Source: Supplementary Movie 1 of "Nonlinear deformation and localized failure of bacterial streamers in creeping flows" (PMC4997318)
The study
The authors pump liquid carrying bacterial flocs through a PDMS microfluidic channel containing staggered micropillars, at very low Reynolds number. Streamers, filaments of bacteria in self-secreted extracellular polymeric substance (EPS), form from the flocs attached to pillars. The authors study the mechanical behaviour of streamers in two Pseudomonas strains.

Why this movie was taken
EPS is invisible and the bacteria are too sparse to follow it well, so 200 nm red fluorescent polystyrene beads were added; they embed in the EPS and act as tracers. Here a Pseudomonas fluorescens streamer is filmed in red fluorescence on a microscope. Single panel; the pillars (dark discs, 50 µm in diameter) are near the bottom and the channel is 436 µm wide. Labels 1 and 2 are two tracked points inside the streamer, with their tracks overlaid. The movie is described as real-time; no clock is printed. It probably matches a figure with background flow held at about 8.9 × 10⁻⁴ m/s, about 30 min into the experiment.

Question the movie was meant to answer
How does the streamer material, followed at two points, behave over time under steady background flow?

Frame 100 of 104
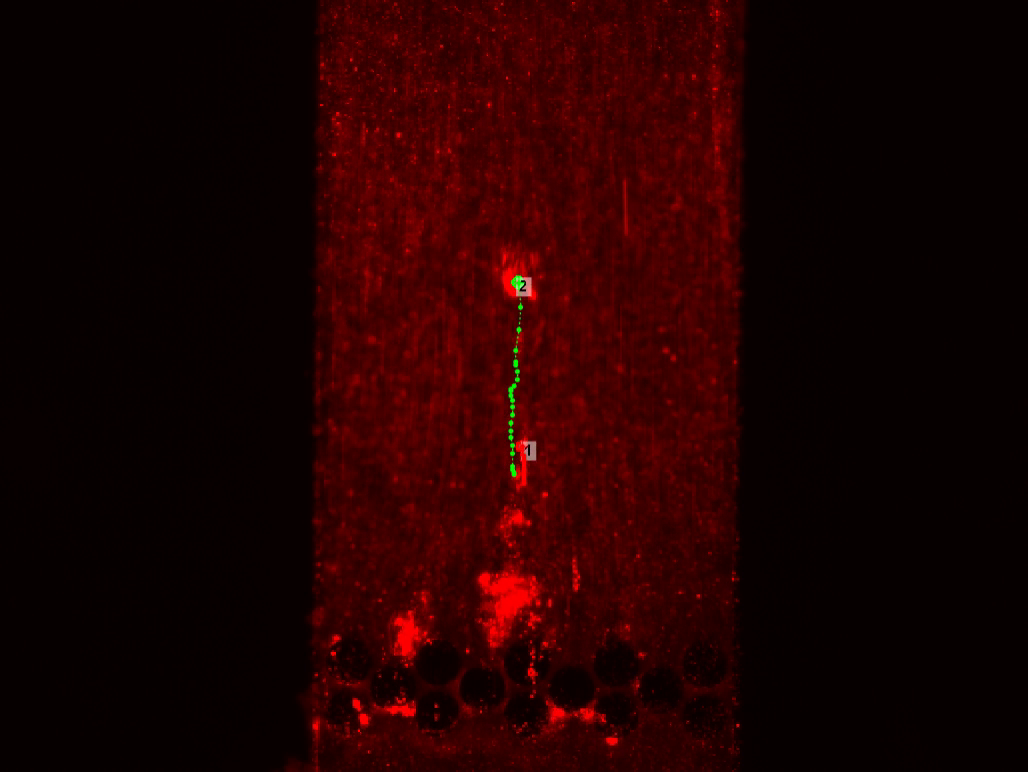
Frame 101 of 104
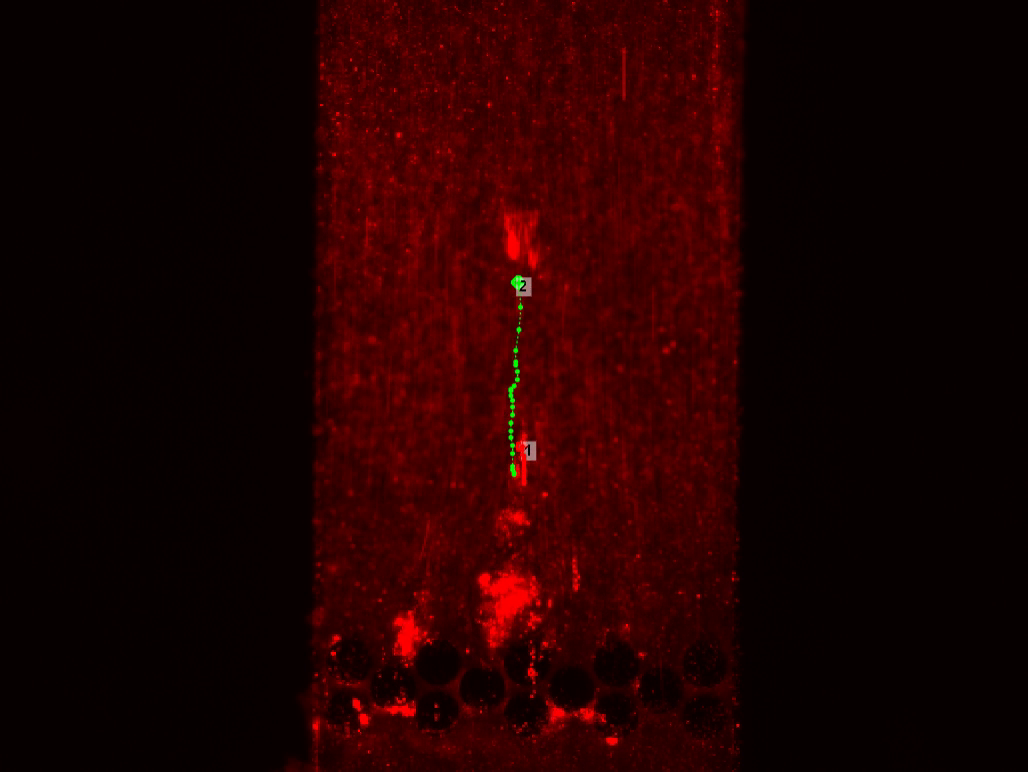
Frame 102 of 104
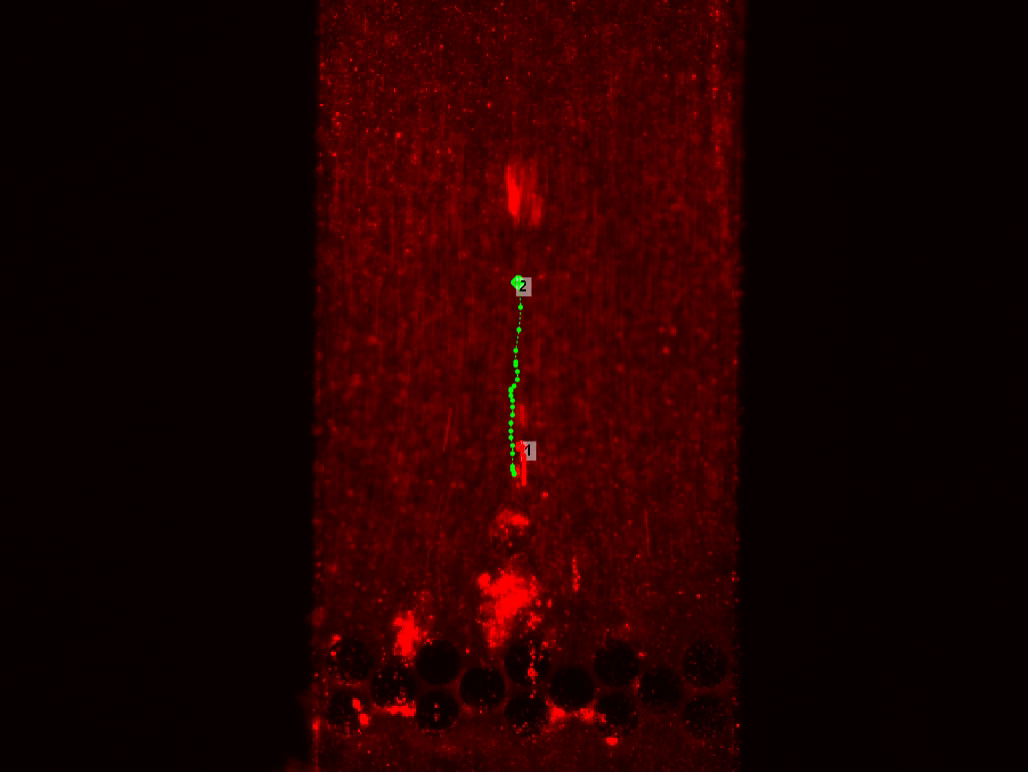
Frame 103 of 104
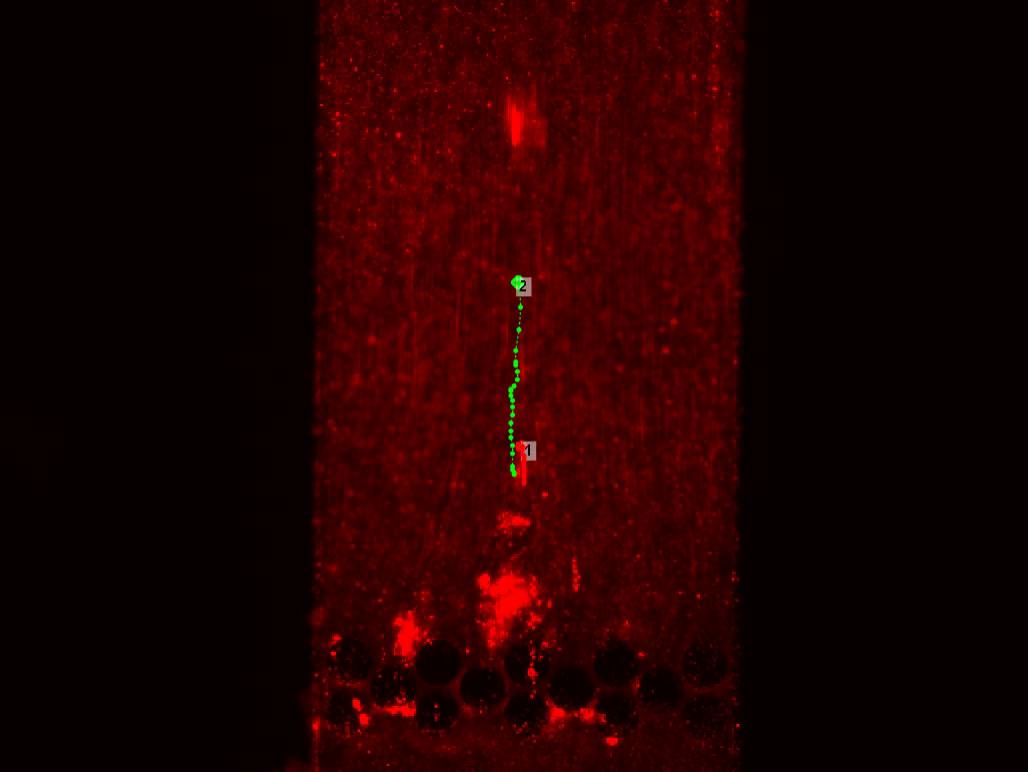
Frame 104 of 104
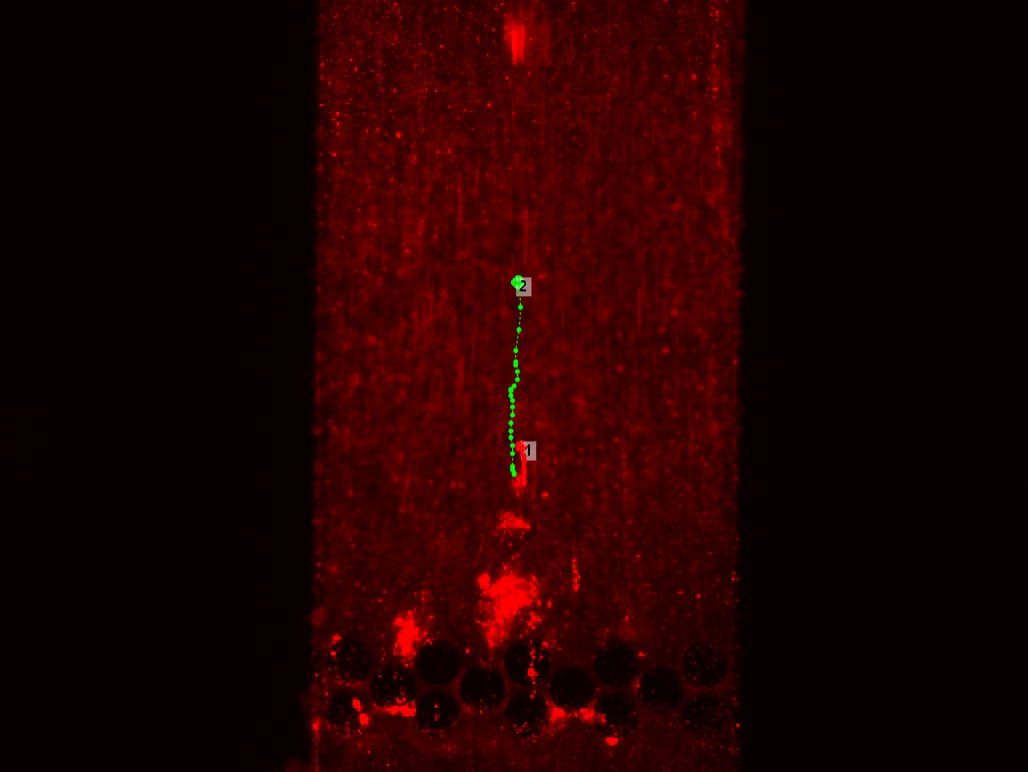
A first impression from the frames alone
The departing fragment keeps speeding up although inertia is negligible. The patch advances about 40, 35-40, 45, 70-75 and then 80-85 µm per frame, while free particles near the channel side were already covering about 110-145 µm. At very low Reynolds number a freed body should take up the local flow speed almost at once, so a speed-up over several frames needs a changing force or changing surroundings. Candidates are an unseen tether still paying out and thinning after the stump began to retract, drift away from a wall into faster liquid, faster flow farther from the array, or uneven frame intervals. The clump of frames 18-24 also sped up (about 40 to 70 µm per frame) over partly the same stretch of channel, so position may explain some of it. If a tether does explain it, EPS threads can transmit force over well beyond 100 µm without carrying any beads.

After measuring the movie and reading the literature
Torn streamer piece speeds up after apparent break
In one filmed event, the piece torn off a bacterial streamer more than doubled its speed over several frames although the liquid's speed stayed constant, which is best explained, but not proven, by a nearly invisible slime thread that held it back for two to three frames after the paper's tracks end.

What cannot be tested comes first: there is one movie with one break, no slime stain, no depth record and no timestamps. The cause is therefore inferred.

The observation holds. When the downstream end of this Pseudomonas fluorescens streamer tears away, it moves about 13, 22, 40, 37, 45, 72 and 84 px per frame from frame 97 to 104. The liquid does not. Bead texture moves 117 px per frame over the last four steps and 107-120 before, bead speed is flat with distance from the pillars on the clean side, and beads followed over three frames do not accelerate (ratio 0.97, n=63). Uneven frames and faster flow downstream are thus unlikely.

Other free bodies are the best controls. Of five tracked in the open channel, none doubled its speed. The passing clump did speed up from about 40 to 60-74 on leaving the streamer's side, so nearness to the streamer slows bodies and may explain the early steps. But at matched positions the fragment ran at 0.55-0.64 of the clump's speed for three steps before reaching 1.01 and 1.18.

At Re about 1e-3 a free body has no memory, so the force or the surroundings changed. I favour a lingering slime thread (about 60%). The stump tip extends to frame 101; in frame 102 a bright blob has come off and the tip draws back. The blob exceeds all 1125 matched null windows, and the fragment's big jump is the next step.

Several results go against this. The thread is not visible. Faint specks behind the fragment that first looked like it failed the matched test. One free floc drifted at a steady 38-46 px per frame along the whole channel, so slow layers exist, and a fragment drifting from such a layer into faster liquid is a real rival (about 25%). That floc, however, never changed speed.

The source paper covers the first half. Fig. 4b and SF2 plot this event up to failure, about frame 100, with two more events in SF2 showing the same upturn, and Fig. 5 already sketches late stretching beyond 100 µm. Nothing found follows the fragment afterwards. Invisible threads that carry force are known from oil drops. What is left is small: in this event, mechanical release may come 0.2-0.3 s after the failure mark. The paper's critical stretch and scaling are not affected.

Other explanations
1. Clean break by about frame 100, then drift in depth from slow liquid near a wall into faster liquid: about 25%. For: the floc at x about 615 shows that a free body can travel at 38-46 px/frame, the fragment's speed in frames 99-102; bead steps are widely spread (quartiles about 69-142 across blocks); fragment lateral sharpness falls from 1.2 to 0.76 over frames 98-104, which could be defocus or motion blur and saturation. Against: that floc stayed at its speed for 12 frames, and none of 5 bodies changed speed twofold; the blob leaving the stump is then a coincidence. The fragment's thickness is not known; Fig. 2 shows another streamer about 20 µm thick off the walls.

2. Slow liquid or invisible EPS envelope round the axis: about 10% alone, and a likely contributor early. For: clump 38-44 beside the streamer, 60-74 beyond it; one axial lane at y=250-340 has a slow peak at 55. Against: at y=180-300 the clump did 60-74 and axial bead lanes 116-124 while the fragment did 37-46.

3. Flow faster farther from pillars: under 3%; beads flat, floc at x 615 constant from y=590 to 54.

4. Uneven or dropped frames: under 2%; bead step 117 px over pairs 99-103, though single pairs are noisy.

5. Inertia: excluded, Re about 1e-3 (established physics).

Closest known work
Nearest: PMC4997318 (opened, source). Same: rapid terminal acceleration under constant flow, necking, 3 events in SF2. Differs: curves stop at failure, about frame 100 here. Left as new: only the motion of one fragment in the next four frames and the hint that release is later than the mark.

PMC7062730 (opened in passages): Pseudomonas EPS threads on an oil drop, described as invisible streamers seen only through attached bacterial clusters; single streamers break off easily; two streamers raise drop drag by at least 80%. Same: invisible threads transmit force. Differs: no timing of release from fragment speed in the passages read.

PMC8526168 (opened in passages): simulated viscoelastic streamers; cites EPS filaments about 200 nm thick and millimetres long. No post-break speed in passages read.

PMC4538384 (opened in passages): floc-mediated streamers, large elastic strain. No fragment release in passages read.

PMC9611572 (search abstract only): capillary thinning of viscoelastic threads.

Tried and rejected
Trailing specks as a picture of the thread: dropped, because the matched-baseline test did not detect them, although the simple test had. The claim that the fragment nearly fills the channel depth: dropped, its thickness was not measured. Per-pair background correlation: too noisy for single intervals (20-151 px), so blocks were used. First tracker masking the green overlay gave distorted steps, replaced by correlation. Patch length as shutter speedometer: not usable, the fragment deforms and saturates. One script returned no output and was rerun lighter. Nine literature searches found no post-break fragment speed.

